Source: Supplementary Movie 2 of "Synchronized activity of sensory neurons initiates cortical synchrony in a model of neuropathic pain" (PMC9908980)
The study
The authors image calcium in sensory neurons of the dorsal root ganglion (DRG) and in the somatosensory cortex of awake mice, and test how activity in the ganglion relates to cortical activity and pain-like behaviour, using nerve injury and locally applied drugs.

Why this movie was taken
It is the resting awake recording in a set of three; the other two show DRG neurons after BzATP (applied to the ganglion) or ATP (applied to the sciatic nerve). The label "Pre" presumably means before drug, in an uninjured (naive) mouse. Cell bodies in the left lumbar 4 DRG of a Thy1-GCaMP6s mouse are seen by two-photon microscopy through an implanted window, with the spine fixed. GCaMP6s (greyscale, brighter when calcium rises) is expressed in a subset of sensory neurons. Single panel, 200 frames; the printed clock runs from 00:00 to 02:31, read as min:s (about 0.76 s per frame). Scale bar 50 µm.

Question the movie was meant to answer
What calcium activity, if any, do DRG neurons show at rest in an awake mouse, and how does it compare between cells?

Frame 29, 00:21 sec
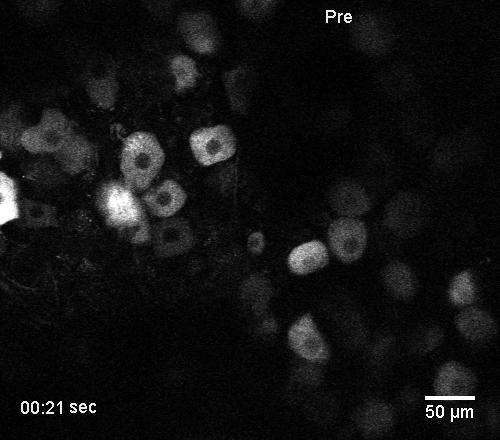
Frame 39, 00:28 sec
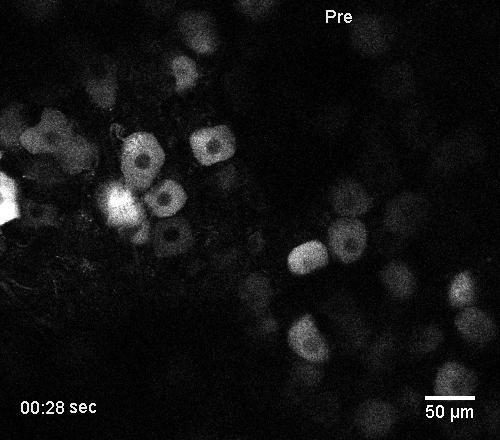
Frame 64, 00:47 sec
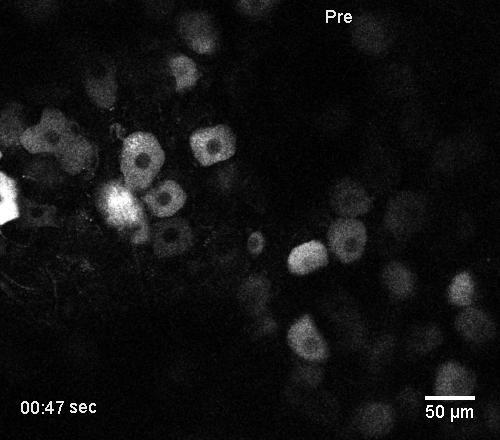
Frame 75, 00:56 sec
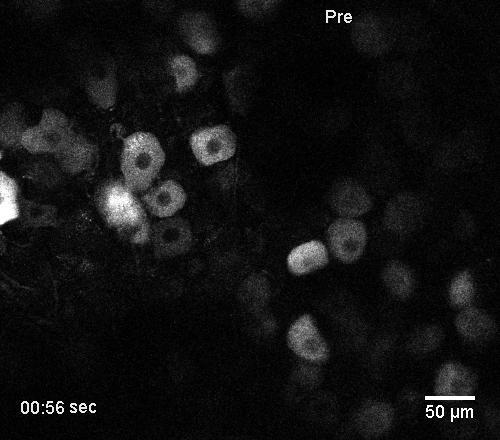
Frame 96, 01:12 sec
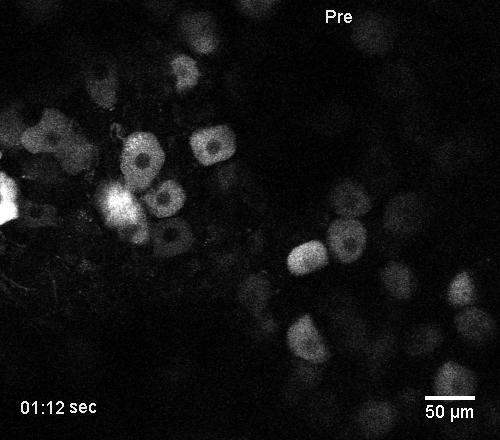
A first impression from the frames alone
Soma and probable axon of one sensory neuron may not brighten in fixed proportion. Seen: the process lights up with the upper soma in several events, but their relative strength appears to vary. The process is clearest near 00:34 (frame 46), is present near 00:21 (frame 29), and is faint near 00:25 and 00:56 although the soma is visible. Known: impulses can pass the DRG axon split without fully invading the soma, and a thin axon clears calcium faster than a soma. Inference: the variation may be only sampling at different phases of decay, or it may show spike trains passing along the axon with variable somatic invasion. The second would be a rare view of this filtering in an awake animal. Identity of the process as this cell's axon is itself inferred from co-brightening.

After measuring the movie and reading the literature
Sensory neuron and probable axon brighten together
In a resting awake mouse, one sensory nerve cell and the thin fibre that seems to belong to it lit up together in all 23 events counted, and their changing relative brightness is about what a slow line-by-line scan of one fixed-ratio signal would produce.

A sensory neuron near the top of the field fires repeated bursts at rest, and a straight thin fibre below it lights up with it. The first reader suspected that the two do not brighten in fixed proportion, and wondered whether impulses sometimes pass along the axon without fully entering the cell body. Two tests that would settle ownership and mechanism, a depth stack and a fast line scan, cannot be run here, and everything rests on one pair in one movie.

The pairing is real. In 23 of 23 soma steps the fibre is lit in the same or preceding frame, and no fibre-only event was found. The line can be followed almost to the soma tip, and the square neuron it passes is not coupled to it. That the fibre is this cell's axon is inferred. The frame-by-frame ratio does vary widely, from 0.06 to 2.45.

The cause looks mostly ordinary. Frames take about 0.76 s, the soma is scanned about a quarter of a frame before the fibre if the scan runs from the top, and both signals decay in roughly one frame. A burst falling between the two scans lights the fibre first; a strict rule finds this before 3 of 23 steps. A single event train with one constant ratio and this delay explains 89% of fibre variance. Reversing or removing the delay makes the fit much worse, and simulated constant-ratio events give the same spread of naive ratios.

The tests could have found the alternative. A 50% variation between events would have left a fibre misfit of about 107-204, against 64 observed and 64-102 for a constant ratio. Letting each of 12 bouts have its own ratio improved the fit by 15.6, which 10% of constant-ratio simulations reach, but all simulations at 50% variation exceed. Three results lean the other way: bout sums differ more than simple noise predicts, though scan timing reaches that spread in 16% of simulations; the best-fitting delay is 0.36 frame rather than 0.24; and the free-ratio gain is near the upper edge. Variation of about 25% or less is therefore not excluded.

If the fibre is the stem between the cell and the axon split, impulses failing at the split would never light it, so this movie cannot speak to that filtering (inference, with the model). The neuron is silent or out of plane in the drug movies. The paper measured cell bodies only, and the figures viewed show no axon trace. Filtering in the ganglion is known from electrical recording; this movie adds no evidence for it. What remains is one example of a soma and probable axon brightening together, and a caution about slow scanning.

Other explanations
1. Variable spike entry into the soma (the reader's exciting reading), about 0.04. For: spread of bout sums and the borderline free-ratio gain. Against: 0 process-only events, 23 of 23 soma steps paired, large variation rejected. If the fibre is the stem between the axon split and the soma, failure at the split would silence both, so this movie could not show it (inference, with the model in PMC4686302).
2. Small real ratio differences (CV up to about 0.25) from indicator non-linearity or handling of bursts, about 0.10 as a main contributor. Best-fit bout ratios run from 0.63 to 1.6 times the common model; not excluded.
3. Axial movement changing only the process, about 0.03. Lateral shift is at most 0.15 px; residuals of the two process halves do not co-vary (r -0.04 overall, -0.25 in active frames). Focus was not measured directly.
4. The process belongs to an unseen cell firing in step, about 0.03. The square neuron is excluded.
5. Faster axonal clearance alone, with no scan delay: disfavoured (451 against 301). Fitted decays are 1.14 frames in the process and 1.41 in the soma but poorly constrained.

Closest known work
Nearest opened: PMC6625980 (passages), the same preparation; somas and axons are visible in Thy1-YFP mice through the window, and soma calcium is measured in awake mice. Differs: the passages read give no paired soma-axon calcium traces.
PMC9847955 (passages): filtering of impulses in the DRG recorded electrically from spinal nerve and dorsal root; stems 61 um (C) and 233 um (A) in rat. Differs: compares peripheral with central branch, not soma with stem.
PMC4686302 (passages): model in which failure at the T-junction keeps spikes out of the stem, and the soma does not fire. Its reference list includes Amir and Devor 2003 on soma invasion and through-conduction, which was not read.
PMC11058805 (search result only): awake L4 DRG responses.
Seven searches showed no paper pairing soma and axon calcium in the awake DRG. Left as new: at most one descriptive soma-fibre pair.

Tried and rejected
Bout sums as a timing-free ratio test: rejected, since with decay near one frame they depend on sampling phase. Left flank as process background: contaminated by a dim cell; with right-flank and profile fits the bout-sum spread persisted. Apparent coupling to the square neuron: vanished after removing slow trends. Process-only events: none. Co-varying residuals along the process: none. A separate ratio per bout: borderline, not significant. Another soma-process pair in other movies: none clean.

